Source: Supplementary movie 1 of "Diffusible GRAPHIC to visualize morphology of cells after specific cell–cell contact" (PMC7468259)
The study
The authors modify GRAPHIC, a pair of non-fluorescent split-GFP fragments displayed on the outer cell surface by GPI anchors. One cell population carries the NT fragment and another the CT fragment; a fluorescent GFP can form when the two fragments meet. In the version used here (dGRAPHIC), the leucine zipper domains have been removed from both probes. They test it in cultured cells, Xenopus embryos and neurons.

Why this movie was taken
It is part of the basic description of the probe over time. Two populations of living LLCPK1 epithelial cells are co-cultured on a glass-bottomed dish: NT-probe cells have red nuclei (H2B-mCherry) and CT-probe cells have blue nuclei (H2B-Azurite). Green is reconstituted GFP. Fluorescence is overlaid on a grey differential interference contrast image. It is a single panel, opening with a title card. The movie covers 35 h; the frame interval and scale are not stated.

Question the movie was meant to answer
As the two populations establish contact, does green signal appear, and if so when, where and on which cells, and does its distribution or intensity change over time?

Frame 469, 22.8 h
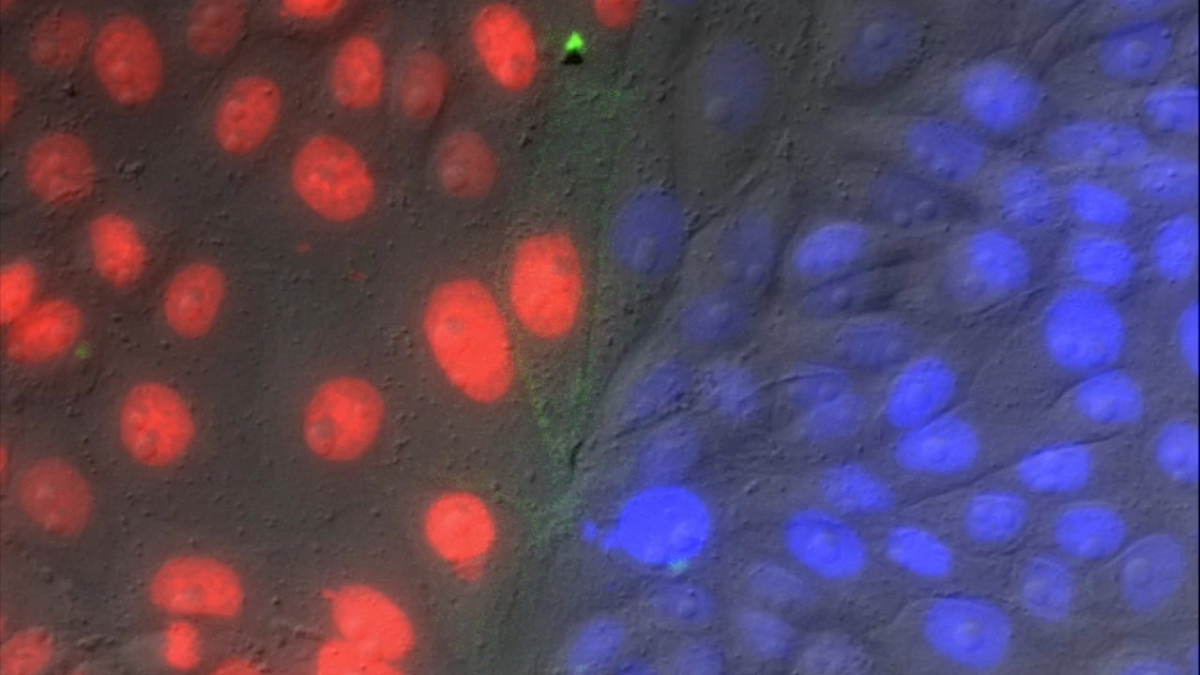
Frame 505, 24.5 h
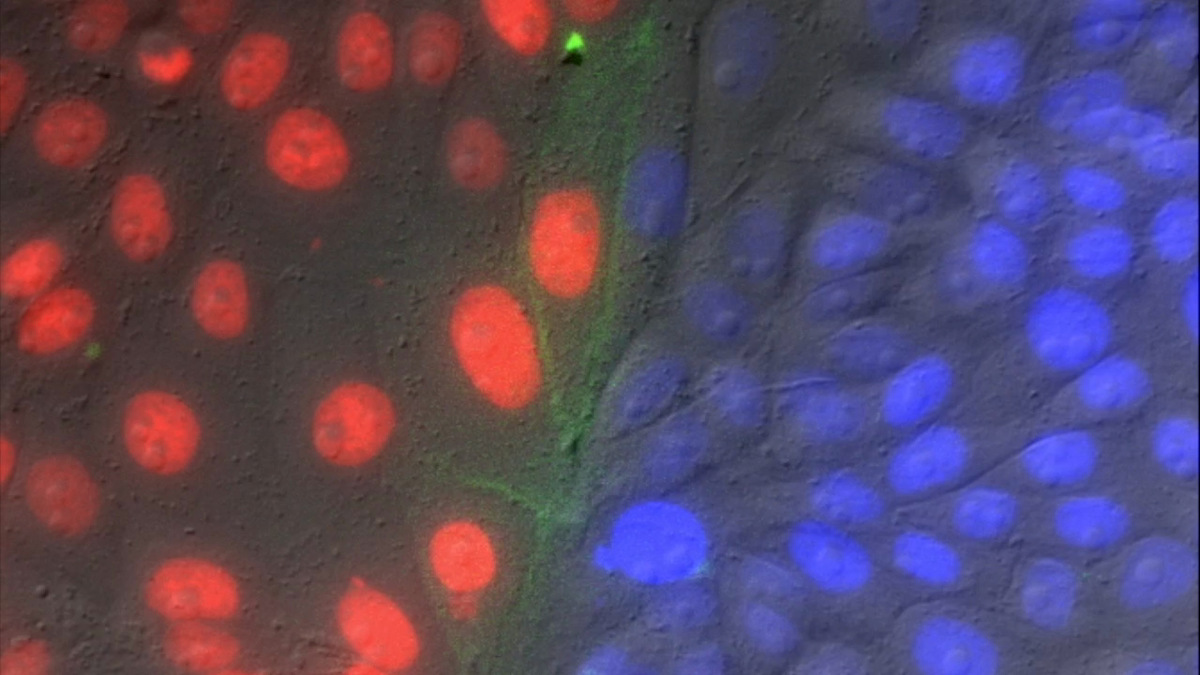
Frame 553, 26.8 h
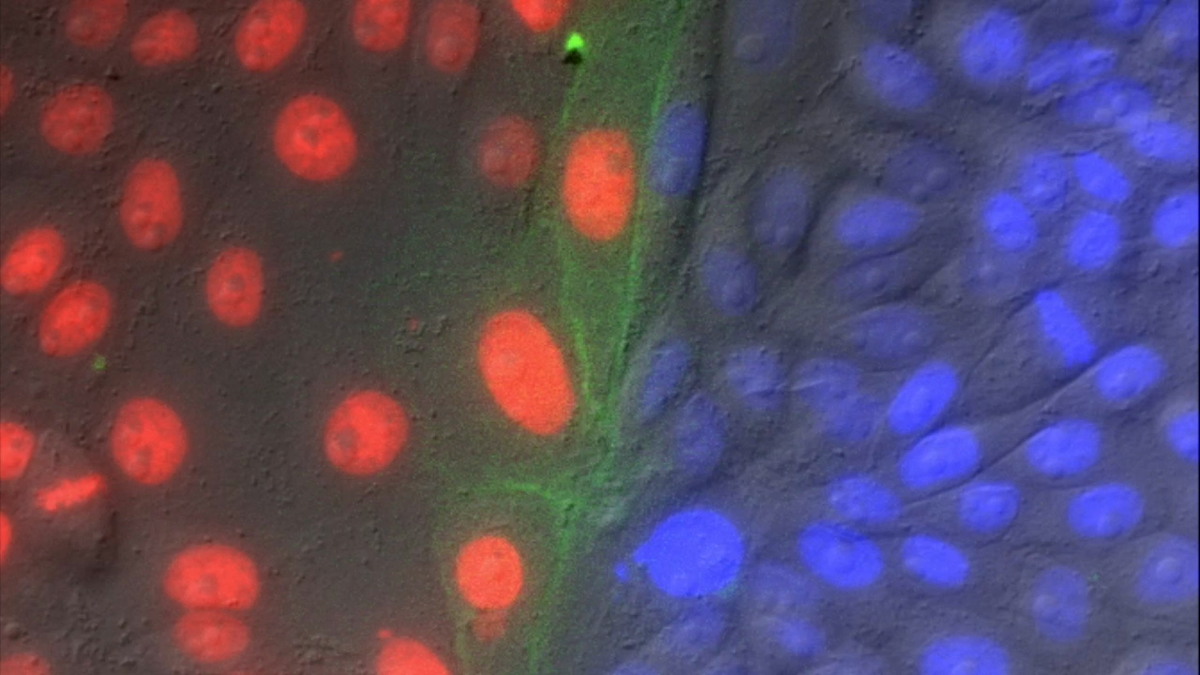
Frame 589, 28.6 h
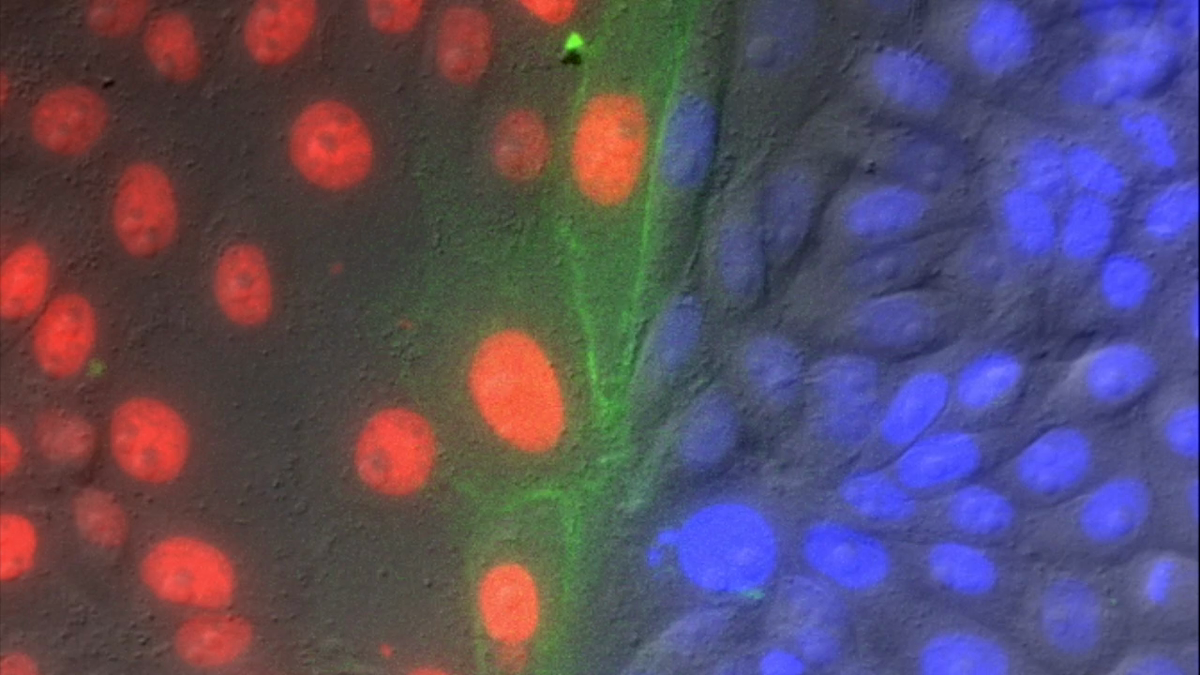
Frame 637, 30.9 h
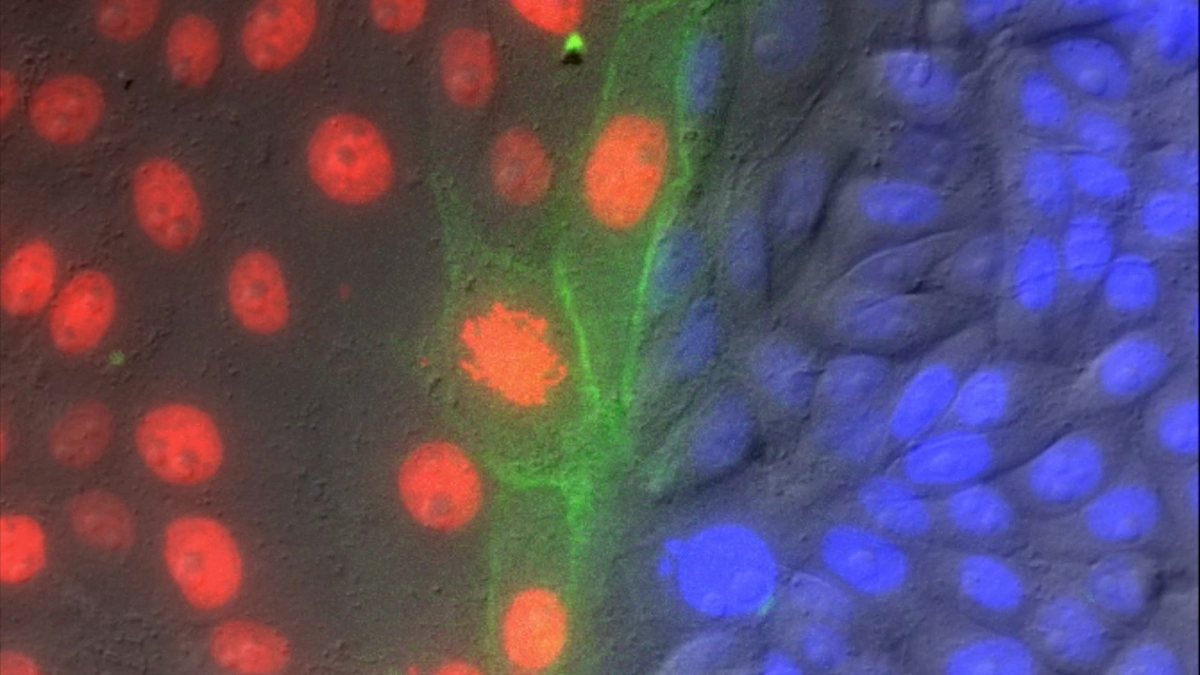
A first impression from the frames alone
Reconstituted GFP ends up almost only on the NT cells. Seen: GFP fills surfaces and outlines of several front NT cells, while touching CT cells never gain a full outline over many hours. The two halves meet symmetrically, so equal anchors should leave product on either partner. Inference: the CT half may be pulled from its membrane more readily, be the scarcer half, or product on CT cells may be cleared faster. An NT lamella lying over or under CT edges would not by itself explain why CT cells lack outlines.

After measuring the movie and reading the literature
Contact-made GFP gathers on only one partner
When the two cell types touch, the green protein built from their two halves covers all three red-nucleus cells at the front but outlines none of about six touching blue-nucleus cells, which the source paper already reports and reverses by redesigning the probes.

What cannot be tested comes first: this movie cannot show which membrane anchors the GFP, how much of each half is on the surface, or how fast product is cleared. No other movie exists. The cause therefore rests on the paper's figures.

The observation itself holds. As the two sheets meet, green appears along the seam and fills the front red-nucleus (NT) cells. By the last image 3 of 3 front NT cells are filled, as is one NT cell set back from the line. Of about 6 blue-nucleus (CT) cells touching the line, counted by eye, none has a full outline and one has a pale edge patch. Green over the three front NT nuclei is 59-85 display units; over the four CT nuclei measured, 9-16. Averaged by side the bias is about 5.6 to 1 after background. That border was drawn from green itself, which favours the NT side; rings around nuclei agree, but with only two per type. This is one field and one contact line, with 41 distinct images.

'Almost only' is the right wording. CT-side signal and ridges do grow, and the patch brightens from 5 to 54. I checked whether blur could explain the haze: at equal distance from the bright area, the dim NT rear and the CT side are similarly bright. Blur can thus account for most of it, although the CT side is slightly higher at 40-90 pixels in three of four images and the NT rear may carry real GFP. The patch remains unexplained: it could be GFP on a CT cell or an overlapping NT edge. A cyan spot near the giant nucleus predates contact.

The interpretation is partly supported. The source paper reports the NT bias as an unexpected result and shows it in Fig. 1B and Fig. 2; Figs 3 and 4 show it in frog embryos and neurons. It has also done much of the reader's proposed test: four spacers on the CT half, or transmembrane anchors on both halves or on NT alone, put GFP on CT cells. Structure therefore influences the side, and blue-nucleus cells are able to carry GFP. Spacers on the NT half changed nothing, so spacer length is not a symmetric rule. The authors suggest that the complex transfers to one membrane and say the mechanism is unclear. Scarcity of the CT half, or faster loss from CT cells, may still contribute.

The nearest other papers concern a secreted variant and anchor-dependent membrane transfer. Nothing beyond measurements of a published result is new here.

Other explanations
1. CT half scarcer (about 30% as a contributor, can coexist). It limits total product but does not by itself choose a side. Methods mention immunostaining of the NT probe; my keyword search of the text found no level comparison. Not excluded.
2. Faster clearance on CT cells (about 15% as a contributor). With other probes CT cells do hold GFP, so they have no general inability; clearance for this pair is unmeasured.
3. Bias belongs to the marked cell line (under 5%). Against: reversal with CT probes still in blue-nucleus cells, and the NT bias in frog embryos and neurons with different markers. A direct fragment swap between the two lines was not seen.
4. Overlap or blur as cause of the main bias (under 5%). Confocal images show GFP around NT cells. Blur can account for most CT haze but this does not settle the CT edge patch.
5. Blue hiding green (under 3%). The subtraction does detect green on blue material: debris and patch.

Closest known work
PMC7468259 (source, opened): the same result in the same movie, with structural reversal. Left as new: only my intensity ratio, cell count and blur check.
PMC10697979 (opened, passages): sGRAPHIC, GFP on neighbouring fibroblasts; differs because one half is secreted.
PMC2806835 (opened, passages): transfer of membrane proteins onto lymphocytes depends on anchor, GPI proteins moving inefficiently; no split GFP.
PMC10295932 (abstract only): GPI-anchored proteins can transfer between cells; no split GFP.
The original GRAPHIC paper (iScience 2019) was not returned by my searches and was not read.

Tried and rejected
Green saturation: not found in sampled movie frames. Repeated frames: found, only 41 images used. First ridge script failed and was rerun. Cyan spot as CT GFP: rejected, present before contact. CT haze as proof of GFP on CT cells: rejected, similar halo on the NT rear. Automatic segmentation missed two front CT nuclei at frame 721, so the CT count is by eye. Frame-to-hour conversion left open, since Fig. 2D starts at 0 h with an open gap that the movie shows only at frame 241.

